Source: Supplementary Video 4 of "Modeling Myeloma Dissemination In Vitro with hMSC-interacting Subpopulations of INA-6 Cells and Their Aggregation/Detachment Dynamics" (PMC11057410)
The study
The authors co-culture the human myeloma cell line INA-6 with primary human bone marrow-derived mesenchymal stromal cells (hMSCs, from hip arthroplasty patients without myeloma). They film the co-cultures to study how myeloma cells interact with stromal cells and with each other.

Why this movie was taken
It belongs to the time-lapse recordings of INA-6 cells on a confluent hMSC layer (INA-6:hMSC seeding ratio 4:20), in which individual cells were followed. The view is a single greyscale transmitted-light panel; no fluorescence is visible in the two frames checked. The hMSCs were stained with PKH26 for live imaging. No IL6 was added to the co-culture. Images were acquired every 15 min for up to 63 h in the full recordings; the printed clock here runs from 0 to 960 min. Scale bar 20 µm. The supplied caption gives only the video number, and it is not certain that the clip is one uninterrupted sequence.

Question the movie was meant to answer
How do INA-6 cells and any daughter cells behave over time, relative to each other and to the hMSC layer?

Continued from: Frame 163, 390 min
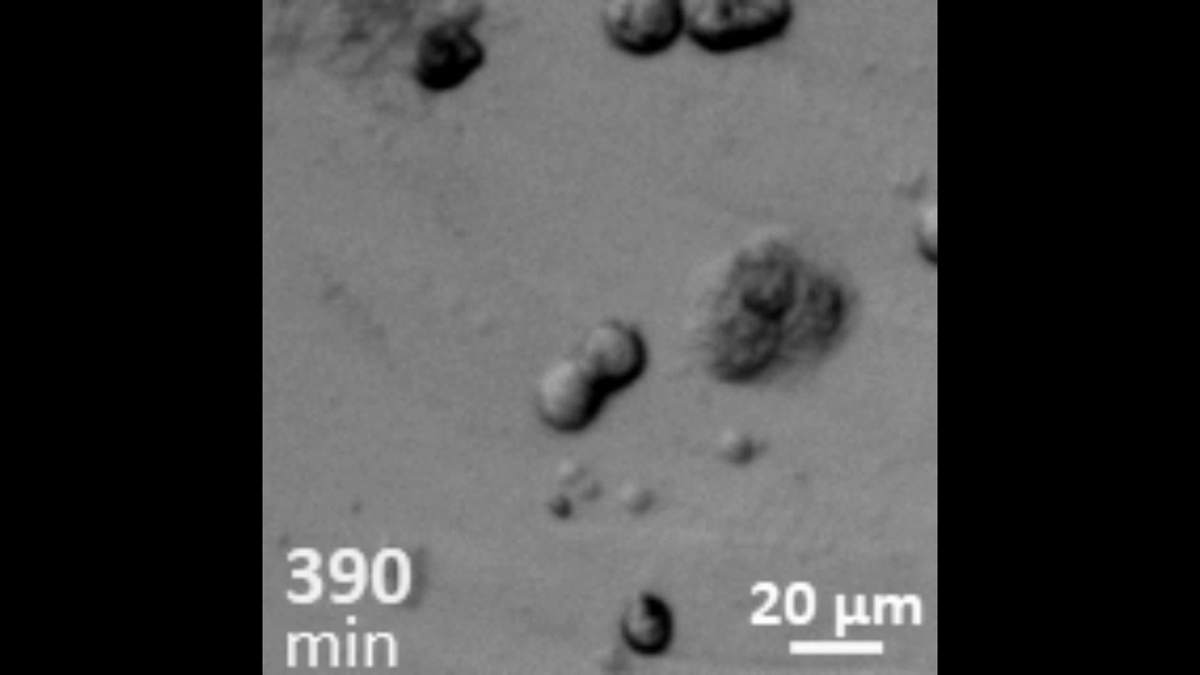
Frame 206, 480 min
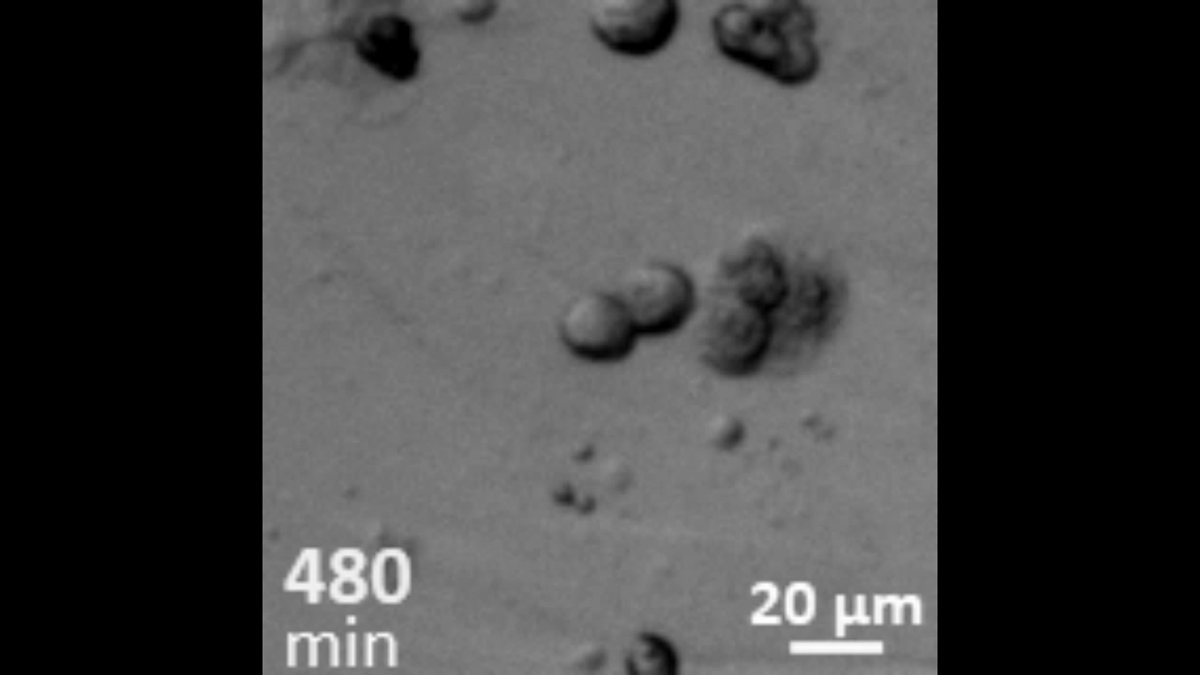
The sister cells remain attached about 6.5 hours after division, through a link that lets one climb right over the other. They lie side by side at 405 min, then increasingly overlap until their centres are only about 7–10 µm apart in projection at 450 min. From 420 to 465 min one sister's outline stays complete across the other, so it rides on top, off the stroma. By 480 min they are back to about 15 µm. Which sister is which cannot be followed safely through the stacking. Adhesion molecules, a persistent bridge or both could still hold them; detached non-transformed fibroblasts can stay joined by an uncut bridge for many hours (PMC5823655). The pair also moves about 16 µm, mostly after 435 min, to within 3–4 µm of the ruptured remnant, so even the lower sister's grip seems to slip now. Shrunken cells shift about 8–13 µm, so this need not be directed migration.

The remnant stays put but now shows two or three rounded granular bodies, perhaps nuclei of a multinucleated cell or several failed cells clumped together. At the upper edge, a round cell and the dense, ragged body beside it separate by 435 min; that body, irregular since the start, looks lobed again and is probably already dying or dead.

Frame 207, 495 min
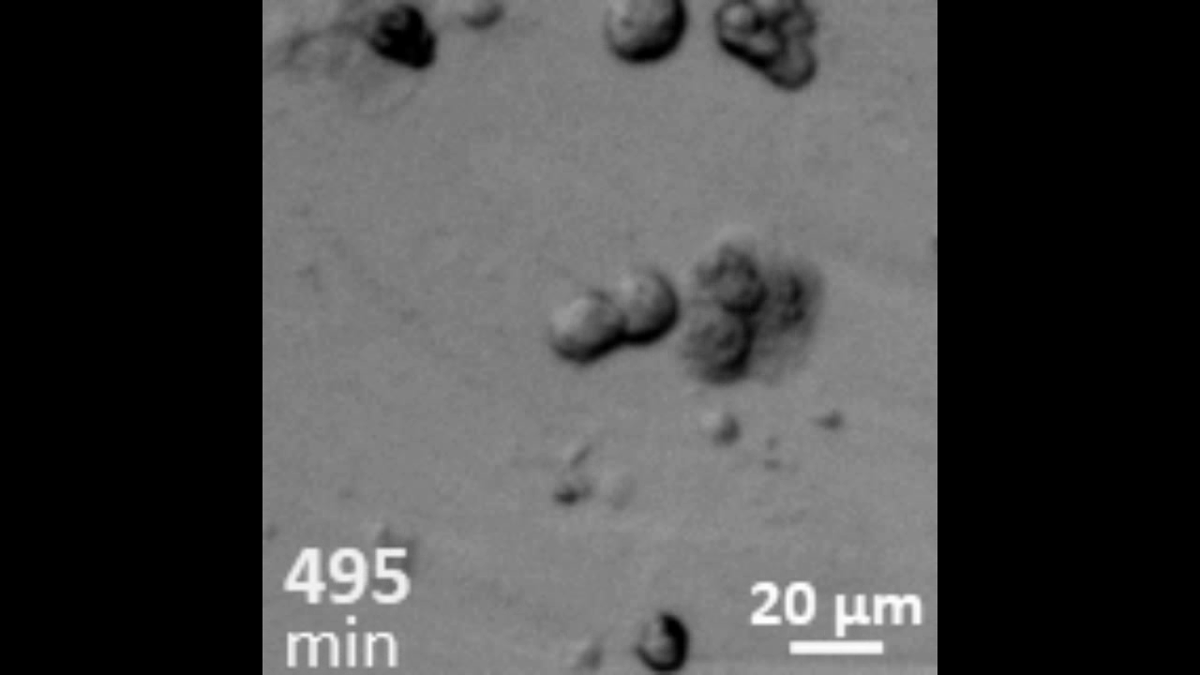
The sister cells stay attached about 6.8 hours after division and move as a unit. Both shift about 3 µm away from the remnant, their centres remain roughly 14 µm apart, and their axis turns by only about 5°, so the tumbling seen up to 480 min pauses. The outer sister looks slightly less round and more textured, which could be mild cortical remodelling or a small tilt.

The ruptured remnant, stationary earlier, follows in the same direction by about 4–5 µm and nearly reaches the inner sister. A dead remnant cannot crawl. Its rounded bodies keep their arrangement, so shared residue probably holds them together. Small debris just below scarcely moves, while the shrunken cell shifts about 3–4 µm roughly the opposite way, which argues against uniform flow. Movement of the hMSC layer underneath, or sticky material linking remnant to sisters, could carry it. The gap closes passively, then, and is not evidence of attraction.

The lobed body at the upper edge now pushes out a pale, smooth bulge about 8 µm wide, a bleb of the kind a failing cell forms when its membrane lifts away and fills with fluid.

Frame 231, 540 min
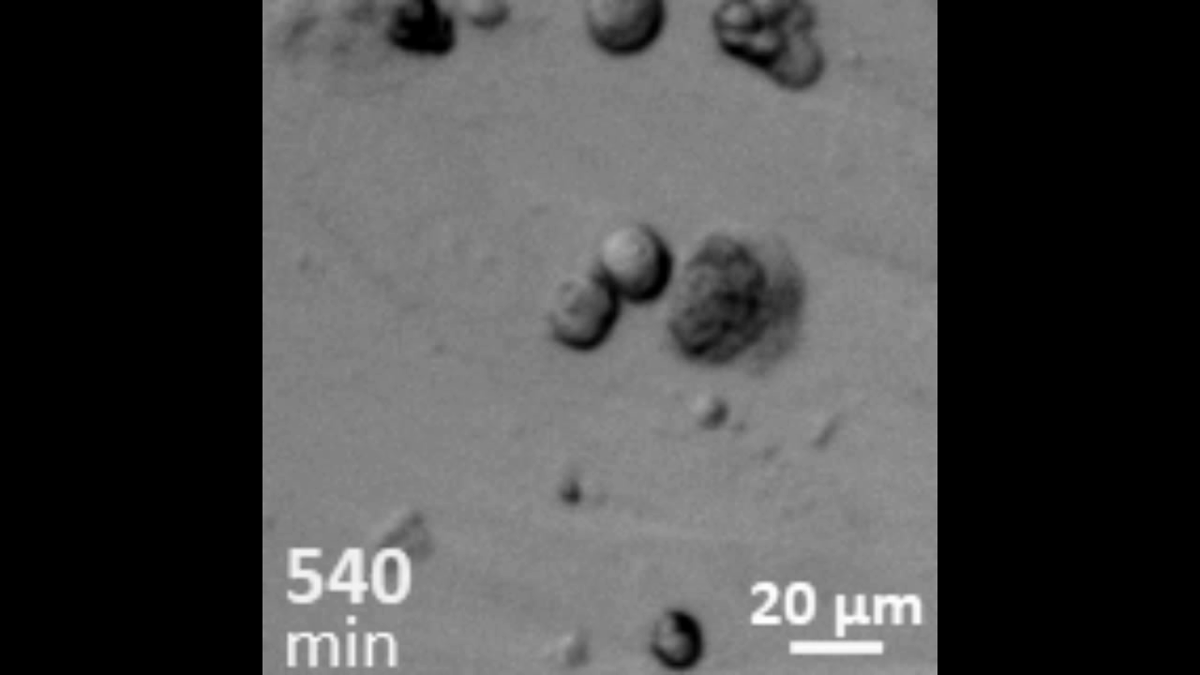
The sister cells stay joined about 7.5 hours after division, and their junction turns again after the pause. Their axis swings by about 25°, mostly by 510 min, as the inner sister moves roughly 9 µm around an outer sister that shifts about 3 µm. Their centres go from about 14 to 16 µm apart with a narrow contact, so a small adhesive patch or persistent midbody still fits better than a broad junction. After 510 min both nearly stop, each moving less than 2 µm per step. The inner sister becomes oval by 525 min and rounds up by 540 min, when the outer one turns lumpier. Mild cortical remodelling or tilt could explain both.

The remnant stays close to the inner sister without clearly sticking. By 510 min its separate rounded bodies give way to one wrinkled, granular mass, through tilting or debris compacting. Nearby cells drift a few micrometres in different directions, so passive forces could still turn the sisters. The pale bulge on the lobed body grows to about 12 µm while the dense part keeps its shape, so this cell is probably ballooning towards rupture rather than breaking into apoptotic fragments.

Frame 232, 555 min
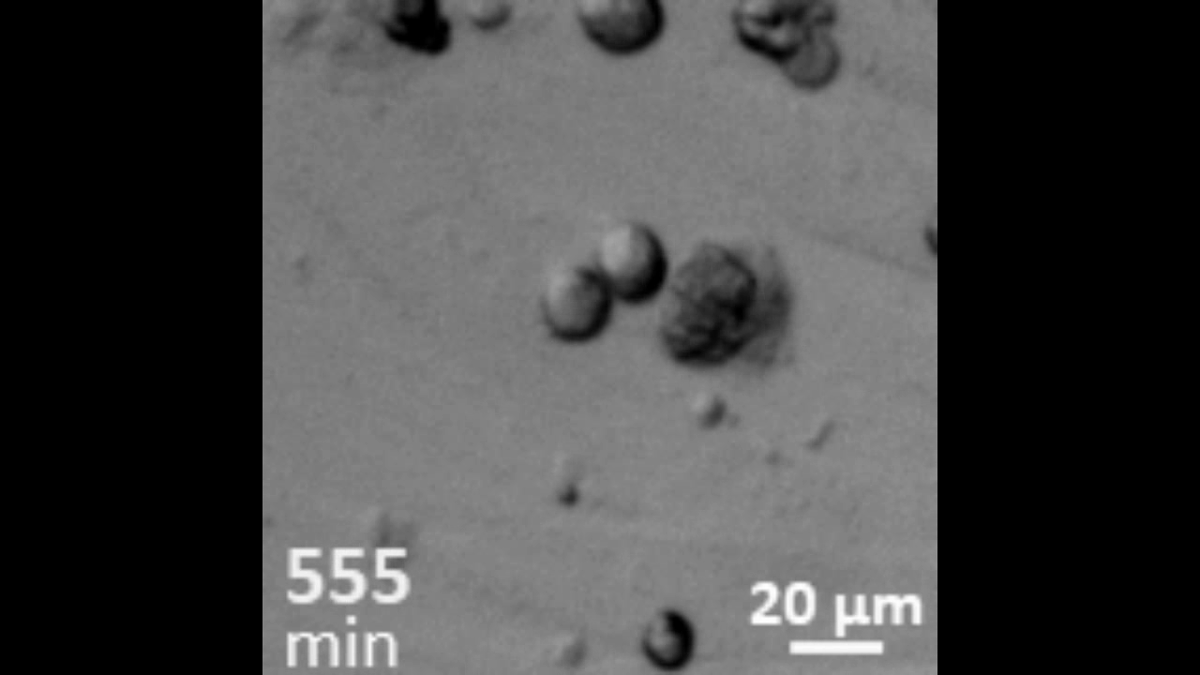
The sister cells stay joined about 7.8 hours after division, and their junction pivots only slightly. This time the inner sister is almost still while the outer one shifts 2–3 µm, turning their axis by about 8°. Their centres stay near 15 µm apart with a narrow contact, so a small adhesive patch or persistent midbody still fits. The outer sister loses its lumps and becomes smooth and round again, which argues against progressive apoptotic blebbing and fits brief cortical remodelling or tilt.

The ruptured remnant moves about 2 µm toward the inner sister, narrowing their gap to roughly 1–2 µm without clear contact. Its surface looks more coarsely creased, perhaps from compaction or a small change in focus. It cannot migrate, so this approach must be passive. The lobed cell moves about 4 µm the opposite way, again arguing against one uniform flow. Its pale lobe persists without visible detachment, leaving blebbing and possible death unresolved.

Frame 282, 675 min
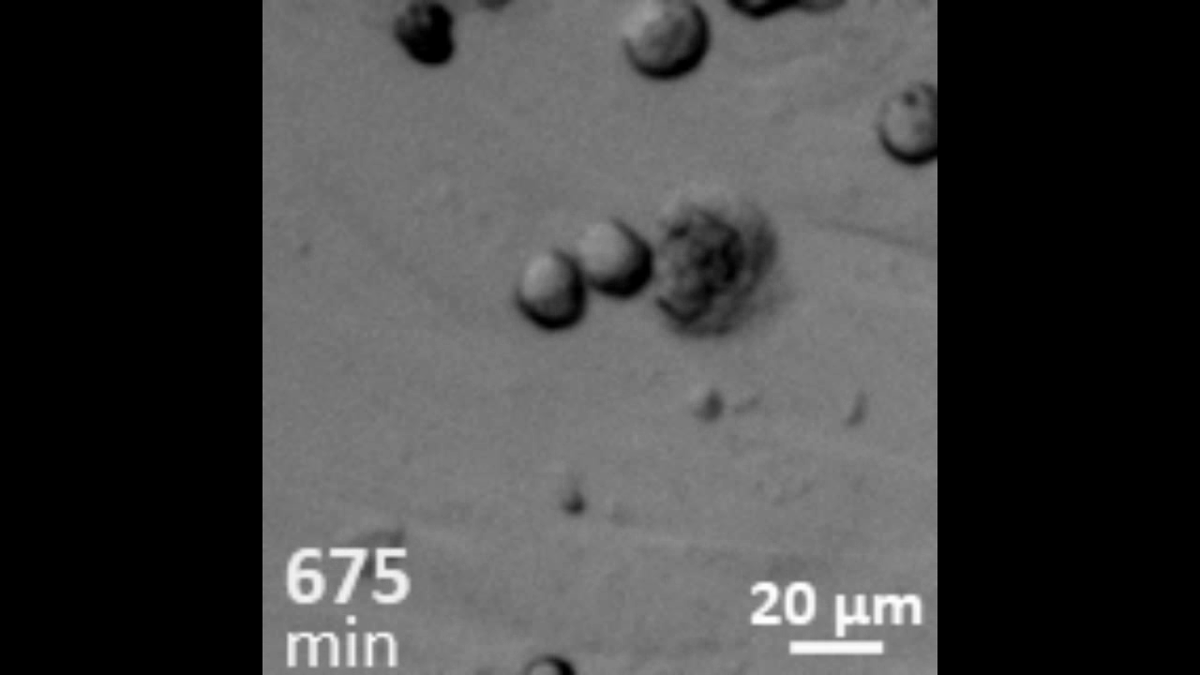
The sister cells stay joined nearly 10 hours after division, and the rolling has stopped. Their axis rocks only between about 25° and 40°, with centres near 16 µm apart and without overlap, and neither moves more than about 4 µm in a step. At 600 min the outer sister draws out a sharp point on the side away from its partner, gone by 615 min, which may be a brief grip on the layer. The formerly loose sister has thus probably found its own hold on the stroma, though the remnant now wedged beside the pair could also steady it. Cells elsewhere are still easily displaced: between 630 and 645 min the lobed body jumps roughly 12 µm one way and a small dense cell at the far margin shifts the opposite way, while debris barely moves.

The remnant reaches the inner sister by 570 min and stays against or within about 1 µm of it. Its rounded bodies reappear from 570 to 645 min, then give way to coarse granules as it shifts about 6 µm by 675 min. This reversibility points to tilting and keeps a multinucleated or multi-cell origin open.

The pale bulge on the lobed body swells to about 15 µm before it leaves view. A smooth, round cell about 18 µm across, probably another INA-6 cell, enters by 615 min without touching the sisters.

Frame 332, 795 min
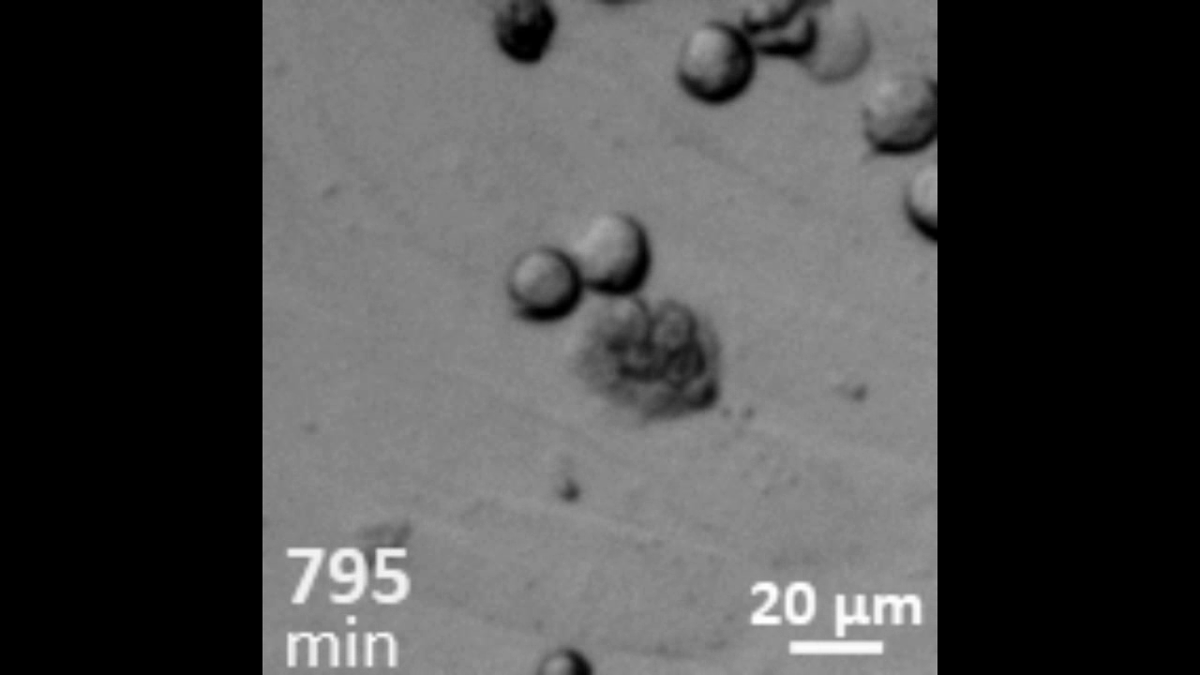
The sister cells stay joined about 11.8 hours after division, even as the ruptured remnant swings around the inner one. Between 705 and 750 min the remnant travels nearly 20 µm, from beside the inner sister to beneath it, staying at or near its surface, then almost stops. The sisters' axis rocks by less than 10°, with centres about 15–16 µm apart. This arc favours sticky residue on the remnant as a passive tether to the inner sister, which is briefly oval at 735 and 765 min and rounder at 795 min. Pulling or tilt could explain that. The remnant ends over a stationary speck of debris, which may have snagged it. Its rounded bodies reappear, keeping the multinucleated or multi-cell reading open.

The lobed cell drifts back into view with its pale lobe now a smooth sphere about 16 µm across, probably ballooning as the large body did before rupture. A round, probably INA-6 cell meets it by 750 min and stays in contact through 795 min; lasting adhesion is unproven.

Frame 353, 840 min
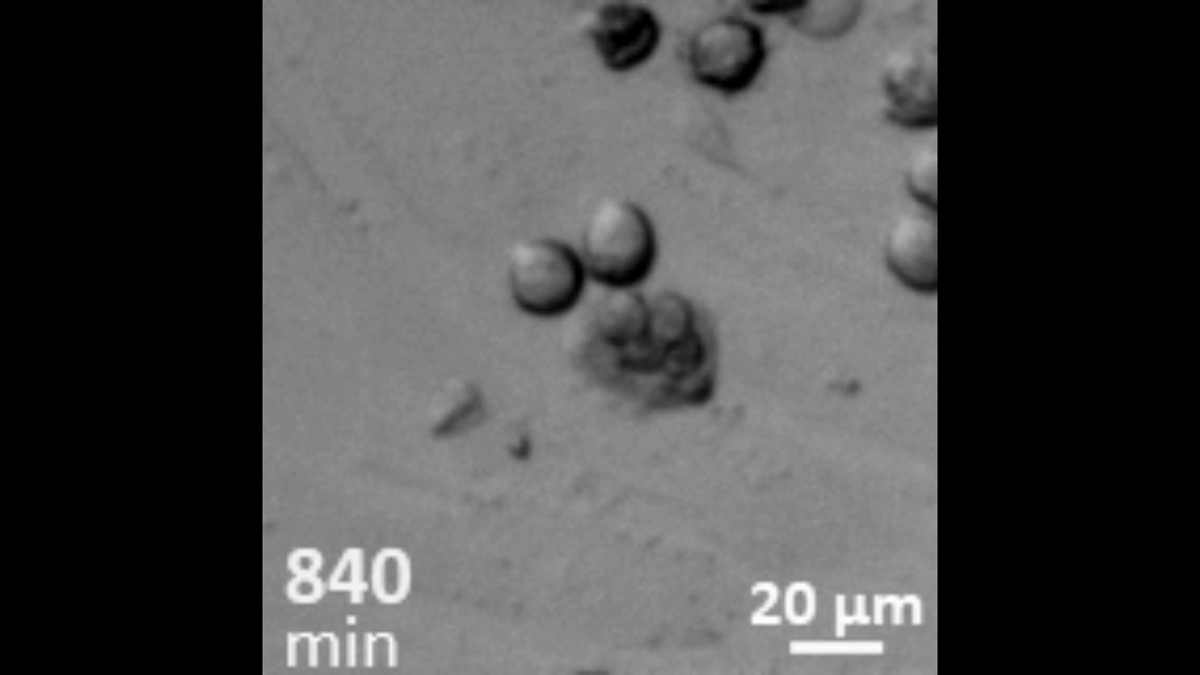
Another INA-6 cell probably divides at the field's margin, so the population may still be proliferating without added IL6. A round cell there is replaced by 810 min by two adjoining cells, one with a ragged flap like that on the first daughters just after division. By 840 min two smooth, round cells lie side by side. The second cell is partly out of view, so a newcomer cannot be excluded.

The round neighbour of the ballooning cell abruptly grows spiky projections by 810 min, then retracts them to a rough, rounded outline, suggesting strong cortical contraction and blebbing. Apoptosis is possible, but it has not clearly shrunk or fragmented. It is a few micrometres from the ballooning cell by 840 min, so that contact was temporary.

The original sisters stay joined about 12.5 hours after division, moving under 3 µm with a steady axis, while the inner one becomes oval. Debris nearby travels roughly 14–30 µm and the shrunken cell about 22 µm, suggesting that the sisters and adjacent remnant are better anchored, perhaps to the hMSC layer.

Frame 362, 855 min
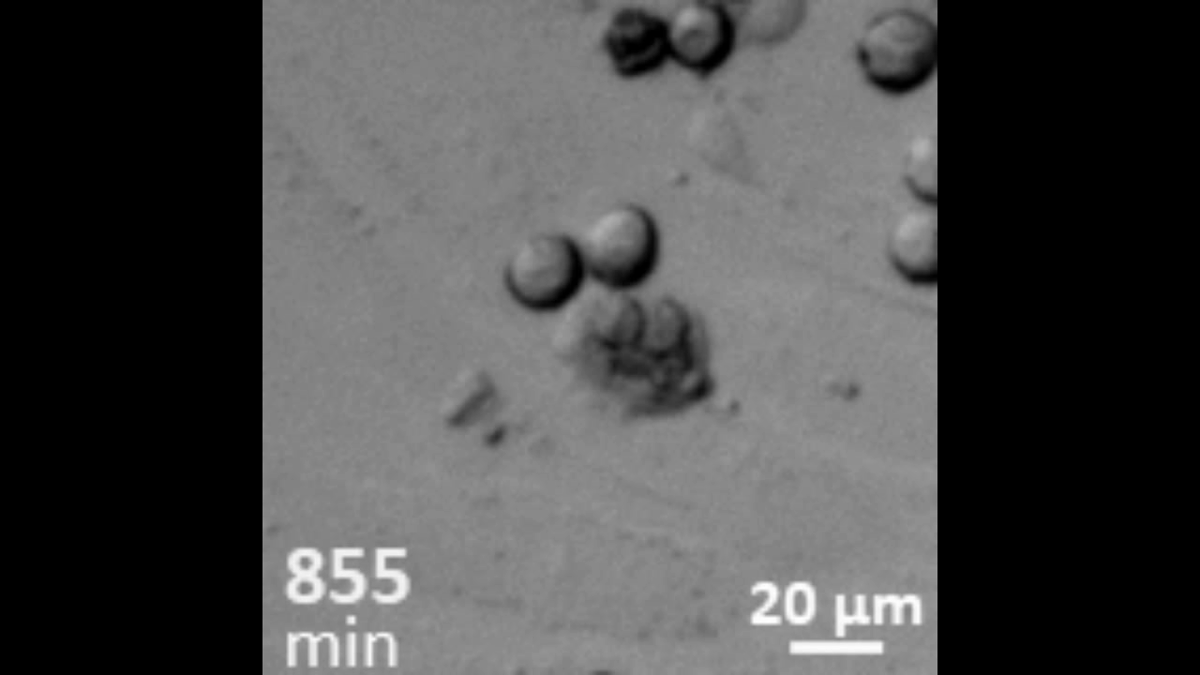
The original sister cells stay joined about 12.8 hours after division and barely move, while looser cells regroup around them. Each sister shifts 1 µm or less, and their axis turns by about 5°. The inner one rounds back from its oval, again suggesting mild pulling, tilt or cortical change. The remnant shifts about 2–3 µm but stays against or just beneath that sister.

The ballooning cell and its rough neighbour drift the same way by about 12 and 7 µm. The neighbour comes to touch the shrunken cell and meets or nearly meets the pale balloon again. It is smoother but slightly smaller, about 14 µm, with a small point left, so recovery and early apoptosis both remain possible.

The probable new daughters stay side by side. Near them, a lumpy cell appears to become a smooth sphere about 17 µm wide and move roughly 9 µm, though it could be a newcomer. Faint hMSC ridges change too, so the living layer may carry some cells.

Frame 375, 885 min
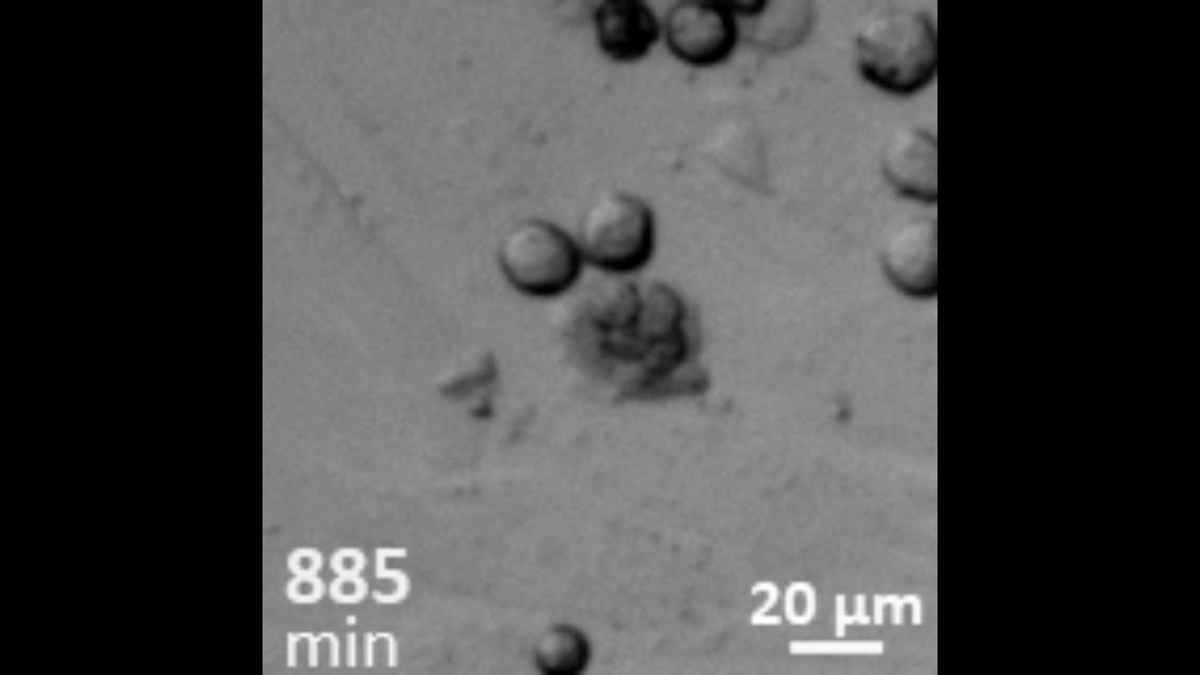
The original sister cells stay joined about 13.2 hours after division, and their junction now looks stretched. At 870 min both taper toward a narrow contact; by 885 min the inner one is squarer with a small pale bump, suggesting mild cortical remodelling. Their axis hardly turns and their centres are about 17–18 µm apart, slightly wider than before, so an adhesive patch or persistent midbody may be under tension. The sisters, remnant and nearby debris shift about 3–5 µm the same way, mostly after 870 min, while cells at the side margin do not follow. A locally moving hMSC layer explains this better than crawling.

The probable new daughters part by roughly 2–4 µm, so not every pair need stay attached; a newcomer remains possible. The rough neighbour of the ballooning cell loses its point and becomes round with a thick, dense rim, but it does not regain its size: it was about 17 µm wide before it turned spiky and is now nearer 15 µm. Blebbing followed by shrinkage fits early apoptosis, in which lymphoid cells lose volume persistently (PMC3901126), at least as well as recovery; no fragments are seen. The nearby smooth sphere turns lumpy again, probably reversible cortical change. The small round cell, about 12 µm across, that had slipped out at the lower margin drifts back in.

